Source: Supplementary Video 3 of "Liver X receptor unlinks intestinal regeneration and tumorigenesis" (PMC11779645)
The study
The authors use mice and organoids to test what activating LXR, a nuclear receptor that controls cholesterol balance, does in the intestinal epithelium after damage and in tumour models.

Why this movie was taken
It is one of three matched conditions in a single-cell replating test. Primary organoids from wild-type mouse small-intestinal crypts were grown for 5–7 days in NR medium (Noggin and R-spondin, no EGF) with the LXR agonist GW3965 (1 µM), then digested to single cells. 10,000 live cells were reseeded in a 20 µl Matrigel dome in the same medium with GW3965; a WNT surrogate and Y-27632 were added for the first 3 days only. The companion movies show EGF-containing medium with DMSO and NR medium with DMSO. One bright-field panel, no fluorescent marker; Incucyte imaging every 6 h from day 0 to day 6 (clock at lower right). Field 7.23 × 5.65 mm; scale bar 1.70 mm.

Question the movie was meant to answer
What do single cells replated without EGF but with the LXR agonist do over six days: do they form organoids, how many, and of what shape?

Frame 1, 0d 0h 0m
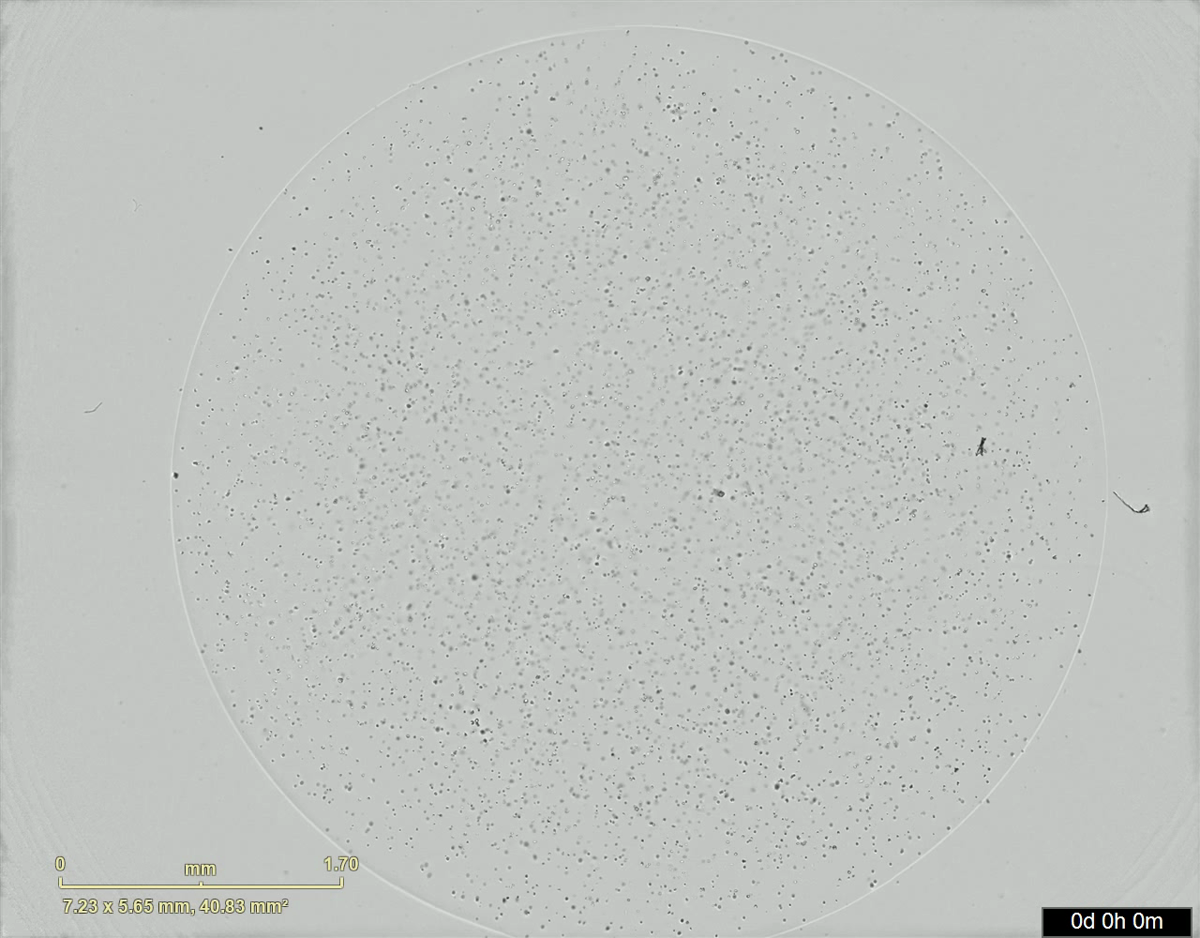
Mouse small-intestinal epithelium renews from crypt stem cells, which normally depend on neighbours: Paneth cells supply WNT, Notch ligands and EGF, while R-spondin amplifies WNT signalling and Noggin blocks the BMP that drives differentiation. Digestion to single cells removes those contacts, so each cell must survive detachment, divide, polarise around a lumen and, to bud, re-establish its own Paneth niche. For the first three days the WNT surrogate stands in for the missing Paneth signal, and Y-27632 inhibits ROCK, limiting the actomyosin contraction that kills isolated epithelial cells. EGF, a major proliferative and survival cue, is absent. The test is whether cells primed for days with GW3965, and still exposed to it, can regenerate organoids anyway; LXR is best known for inducing cholesterol-efflux genes.

At time zero the epithelium is fully disassembled. Thousands of small, round cells lie scattered through the Matrigel dome, some blurred because they sit at other depths, with only occasional doublets or small clumps that may be incompletely dissociated. No cell group encloses a lumen or carries a bud, so substantial organoids appearing later must be built anew. Bright field cannot tell stem cells from differentiated or dying ones; only later growth will reveal which cells could regenerate.

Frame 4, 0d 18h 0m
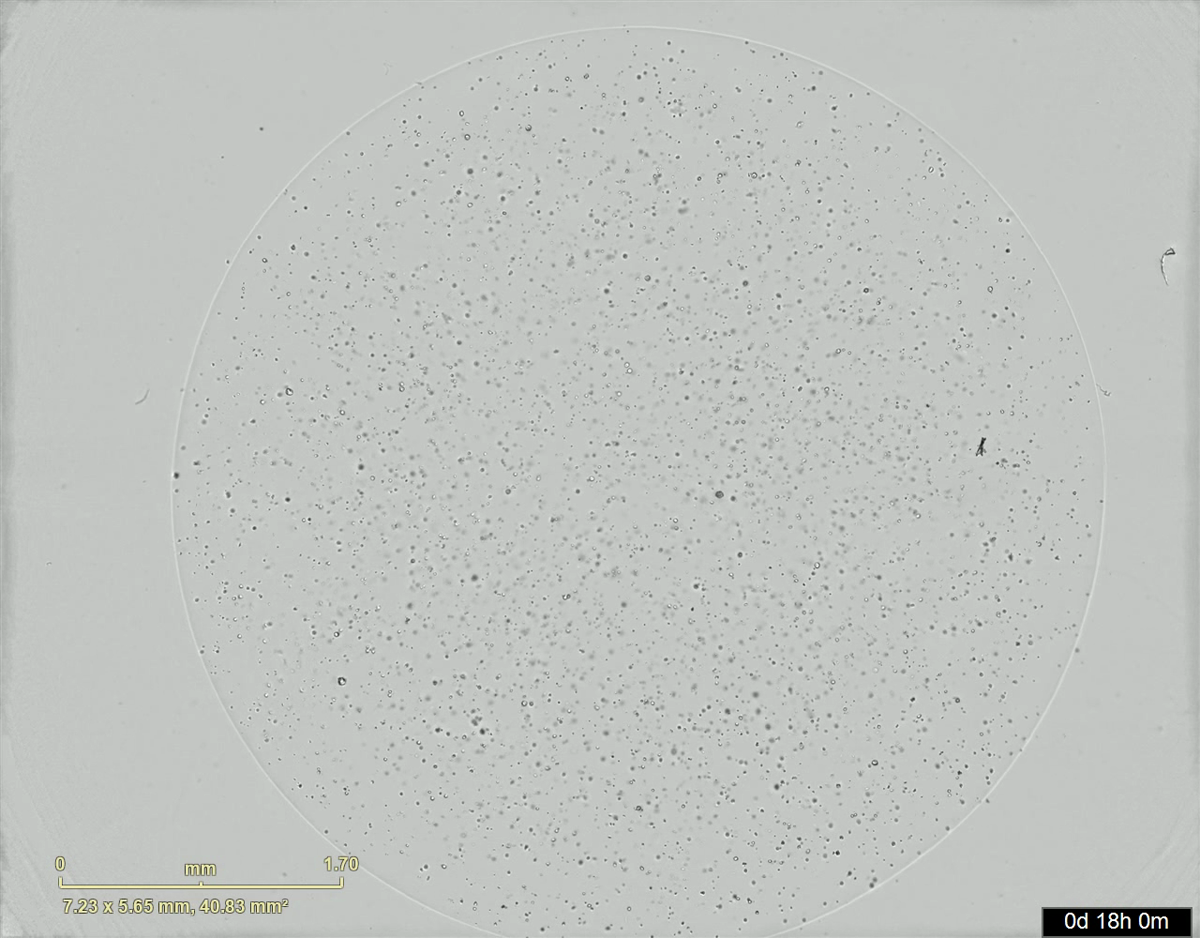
The population begins to diverge: a minority of cells enlarges while most stay small or fade. By 18 h, scattered round bodies, roughly 30–45 µm across, stand out throughout the dome, and some have a bright centre inside a dark rim. The change builds gradually, with a few visible at 6 h and many more by 12–18 h. Intestinal progenitors typically need about 12–24 h per cycle, so one or two divisions could contribute, but the earliest ones probably reflect cell swelling or small clumps that escaped dissociation. The bright centres could be first lumens, filled by ion-driven fluid secretion, but refraction through a rounded or swollen dying cell would look similar.

One irregular clump near the dome's centre rounds into a compact sphere, consistent with cells re-forming adhesive contacts and pulling together even with ROCK inhibited. The many small, fainter bodies are probably differentiated or dying cells, though shifts in depth also alter their contrast. No buds are visible, and WNT surrogate is still present, so independence from it remains untested.

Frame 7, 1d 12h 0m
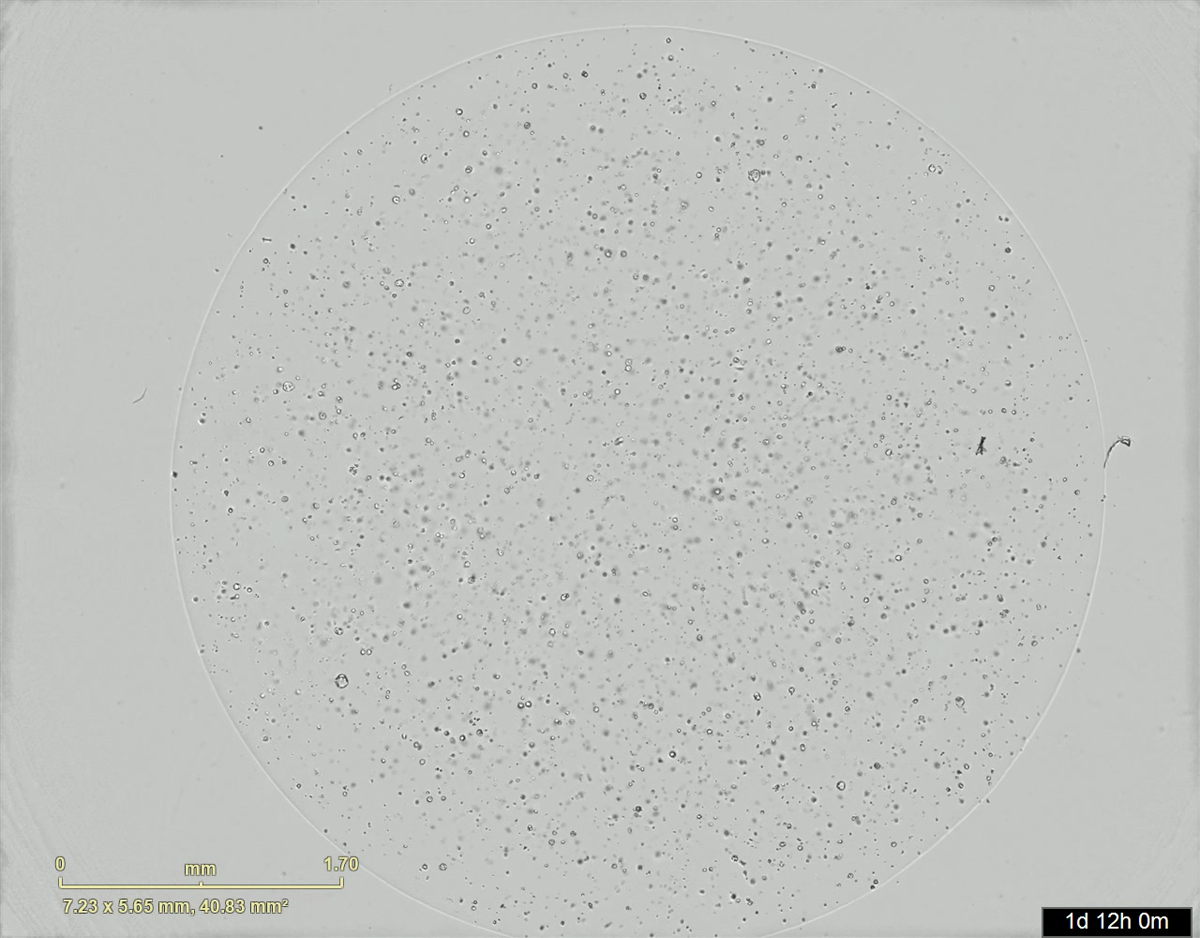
The surviving minority is now building small hollow epithelia. Many more bodies have a clear centre inside a distinct rim, mostly from 24 h onward, and the better-focused ones reach roughly 45–60 µm. One in the lower-left part of the dome keeps its place and widens from about 45 to 80 µm in 18 h. Such sustained enlargement argues against dying cells for these growing bodies and favours early cysts, in which polarised cells secrete ions and water into a shared lumen. Fluid can swell a cyst faster than division adds cells, so diameter overstates proliferation.

The compact sphere near the centre, dark until about 24 h, then shows a bright centre but does not grow. Without widening, a lumen is not established: a solid ball slightly out of focus would refract light the same way. Most seeded cells remain small, so regenerative capacity looks restricted to a subset. Growth is proceeding without added EGF, but WNT surrogate and Y-27632 still support it, and without the controls it cannot be credited to GW3965. The cysts are mostly round, with no clear buds.

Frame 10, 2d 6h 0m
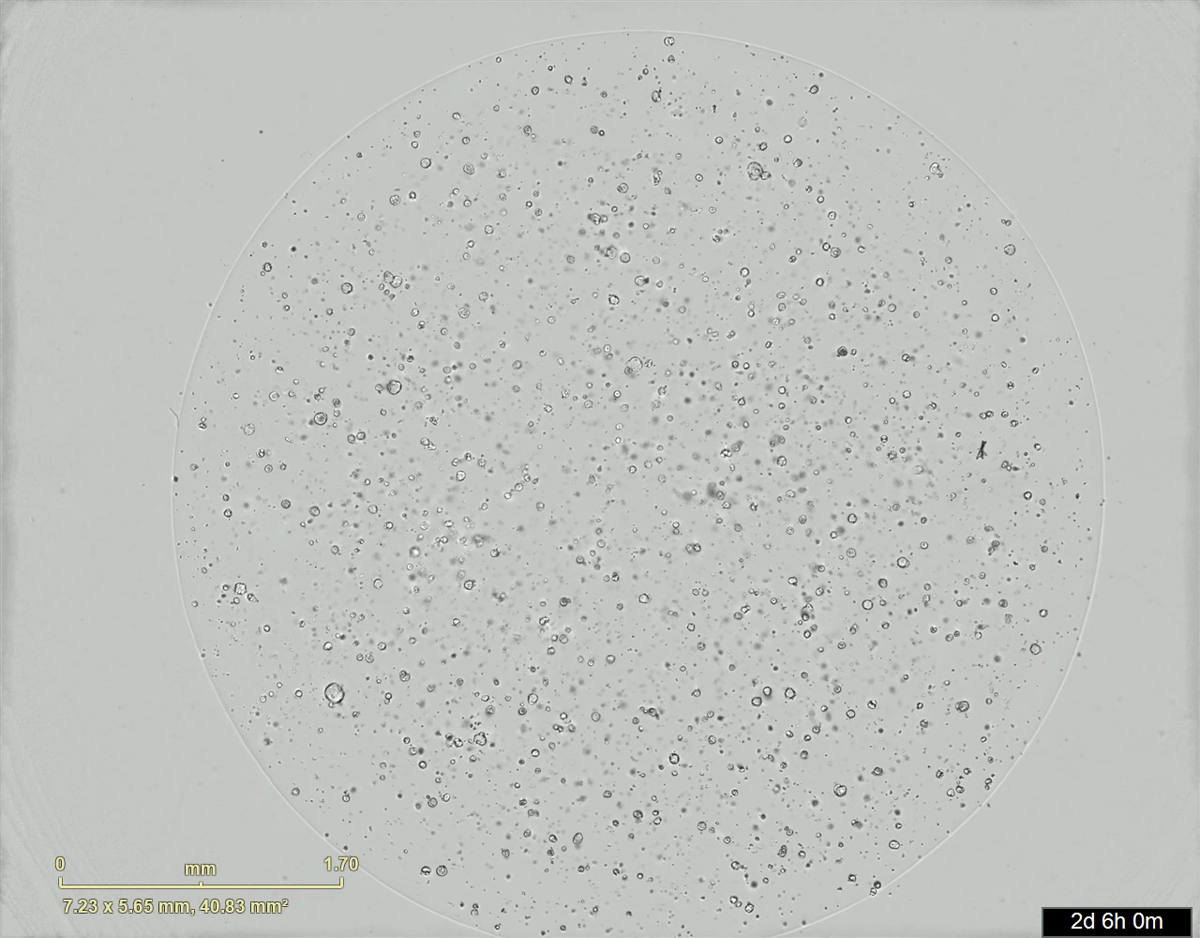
Clonal-scale growth is now spreading beyond the early leaders: well over a hundred hollow epithelia have clear rims, many about 50-70 µm across. Cysts followed in place keep widening, so this is real expansion, although the sharp rise in crisp outlines by 2 d 0 h probably also includes a focus shift. The leading cyst goes from about 80 to 120 µm in 18 h, and one near the dome's lower right from about 50 to 75 µm. That roughly doubles wall area, which one round of division could cover, or fewer if fluid pressure stretches and thins the cells.

The smooth spherical form fits a WNT-driven, largely progenitor epithelium; in other intestinal organoids, high uniform WNT suppresses the local differences that pattern buds. I see no clear buds here, and most seeded cells still have not grown.

The compact sphere near the centre turns dark again by 1 d 18 h and then lies among blurred neighbours, so it shows no lasting lumen and may be a solid or dying clump.

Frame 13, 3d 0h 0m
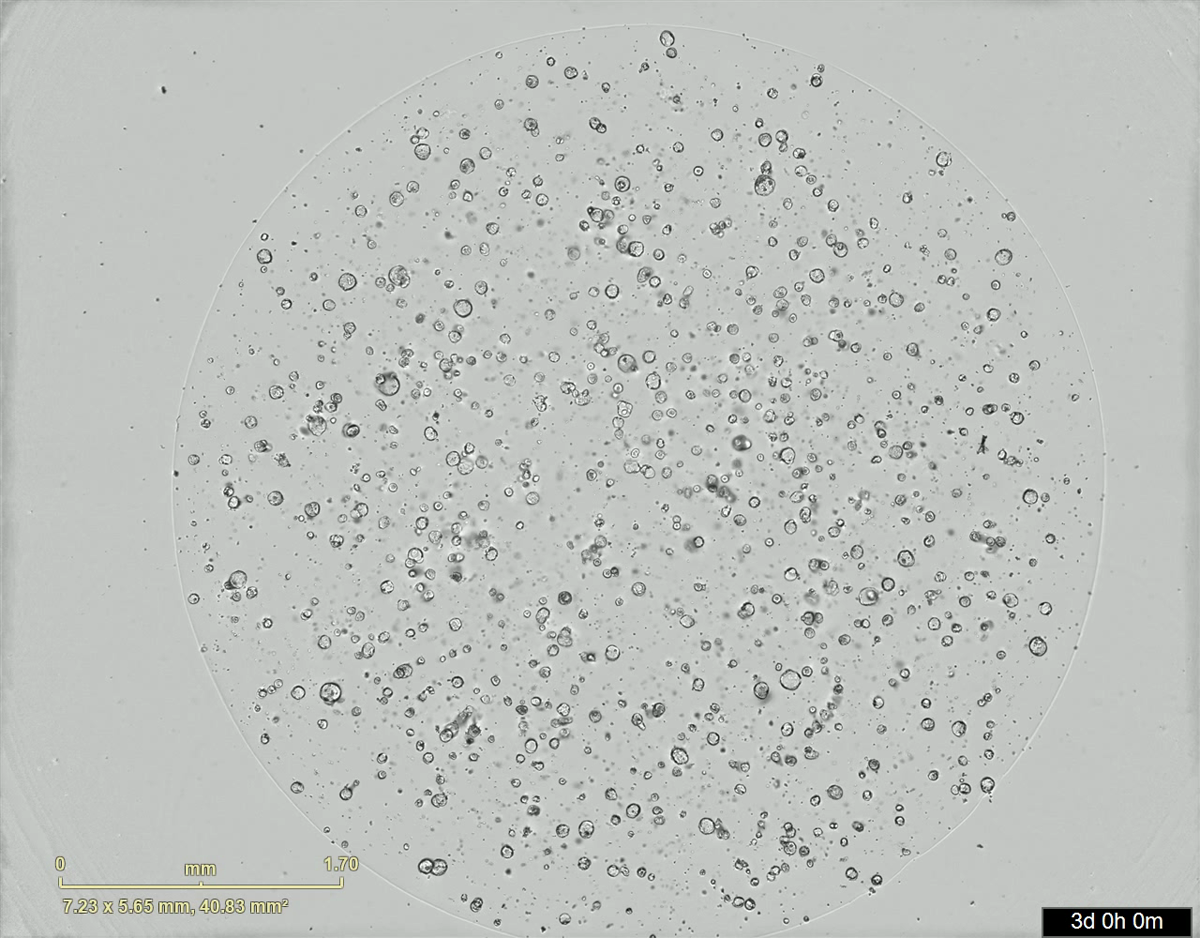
The surviving progenitors have entered their fastest expansion so far, and growth is no longer confined to a few leaders. Several hundred hollow epithelia now have clear rims, many about 70-100 µm across, so at least a few percent of the 10,000 seeded cells appear to have founded one, assuming few came from clumps. One cyst in the lower right of the dome widens steadily from about 65 to 120 µm in 18 h. Its wall area more than triples, so fluid-driven stretching and thinning of the cells probably add to division.

The original leader, in contrast, barely exceeds 120-130 µm. A leak or slower secretion could explain that, but so could slower division. Crowded, irregular groups are probably neighbouring cysts pressing together; I see no clear buds.

All this growth had WNT surrogate and Y-27632. They are due for removal now, so the next days test whether the cysts can sustain themselves and form their own Paneth niches on NR plus GW3965.

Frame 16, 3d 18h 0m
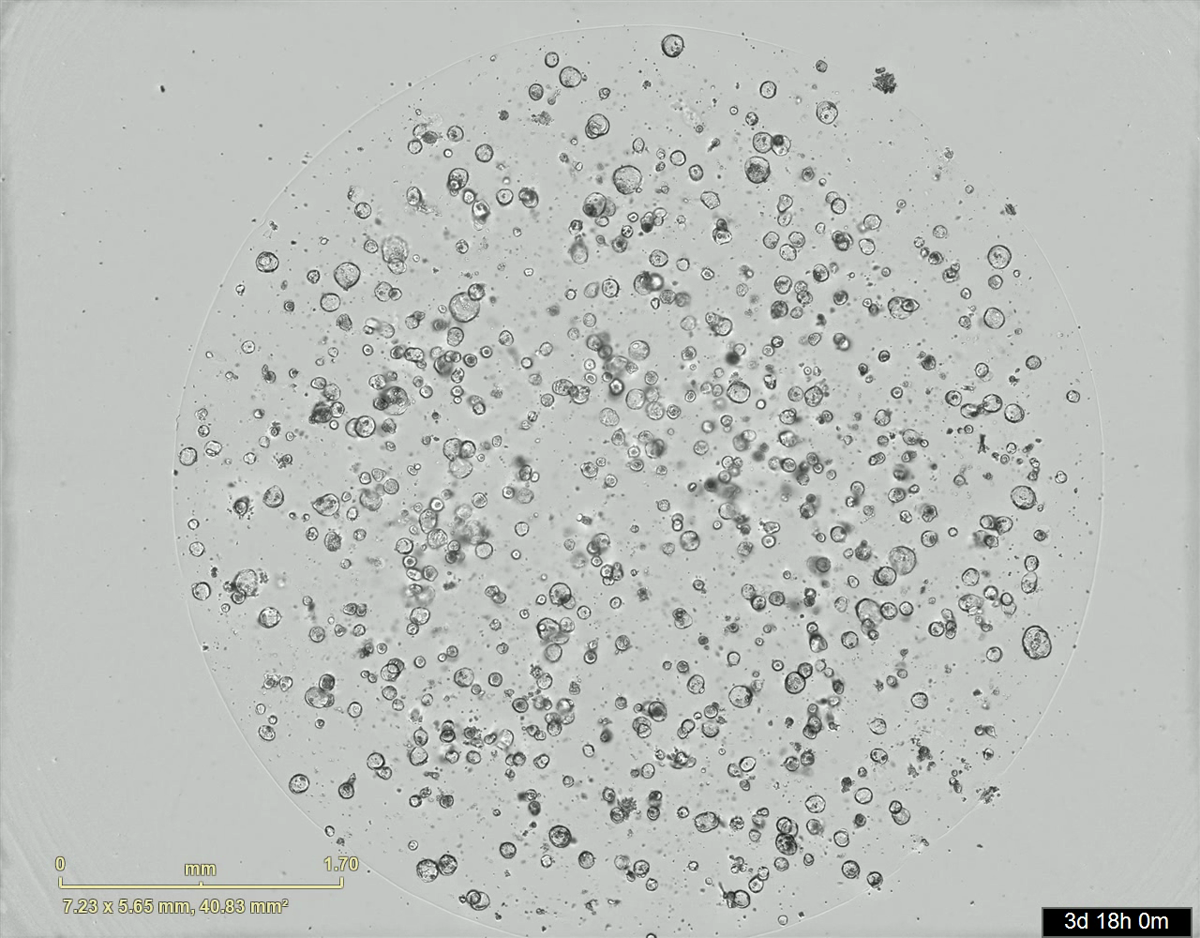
The organoid population splits into cysts that keep expanding and others that fail. Removing WNT surrogate and Y-27632, due around day 3, does not halt growth. The cyst near the dome's lower-right rim goes from about 110 to 180-200 µm across, and others go from about 85-110 to 160-180 µm. Continuing fluid secretion and division both probably contribute. Eighteen hours is short, though: residual surrogate and WNT-primed progenitors could still carry this, so self-made WNT is not shown.

Other epithelia lose integrity. A cyst at the upper-right edge is already fragments by 3 d 6 h, and ragged clumps appear elsewhere. Two early front-runners deflate between 3 d 12 h and 3 d 18 h: the fast grower from the last note drops from about 160 to 120 µm with a darker rim, and the original lower-left leader, about 130-150 µm until then, becomes a dense ball of about 95 µm while a neighbouring cyst slides in beside it. Loss of this much volume in six hours points to a leak and lumen collapse. Returning ROCK contractility could promote this, but so could overstretching, loss of survival signals or medium-change disturbance. Dark lumen contents in some cysts are probably shed cells. Most survivors remain round, without clear buds.

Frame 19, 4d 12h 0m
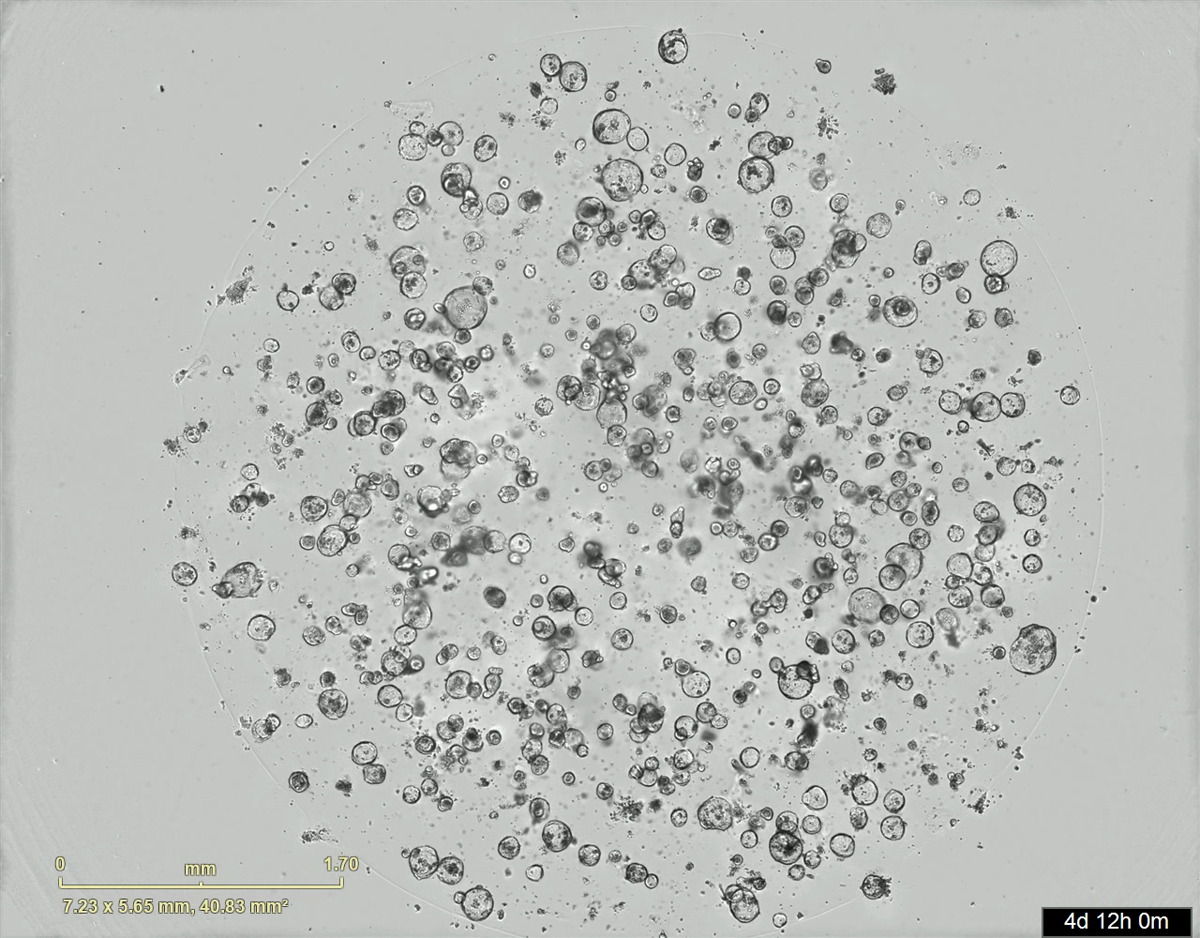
Budding begins in some organoids while other cysts keep inflating, about 36 hours after WNT surrogate and Y-27632 were due for removal. In the dome's interior, one organoid is a smooth sphere at 3 d 18 h, an elongated oval by 4 d 6 h, and carries a two-lobed bud at one end and a blunt arm at the other by 4 d 12 h. A few others nearby show similar projections, though most organoids are still round. In other single-cell-derived mouse organoids given WNT3A and Y-27632 for three days, budding likewise appears around day 4 (PMC11999871).

The largest cyst, near the lower-right rim, widens from about 180-200 to roughly 280 µm, and another left of the upper centre from about 180 to 260 µm. Roughly doubled wall area could come from one division plus stretching. This makes simple carry-over of surrogate somewhat less likely, but does not show that Paneth cells supply WNT.

Collapse can be reversible: the fast grower that had shrunk to about 120 µm refills to about 160 µm by 4 d 0 h and about 200 µm by 4 d 12 h, so its wall probably resealed and resumed secretion. The collapsed original leader stays dense. At the upper-left and upper-right rims, two cysts intact at 3 d 18 h are ragged by 4 d 0 h and debris afterwards, an abrupt loss of epithelial integrity. Many survivors hold more dark lumen material, probably shed or dying cells.

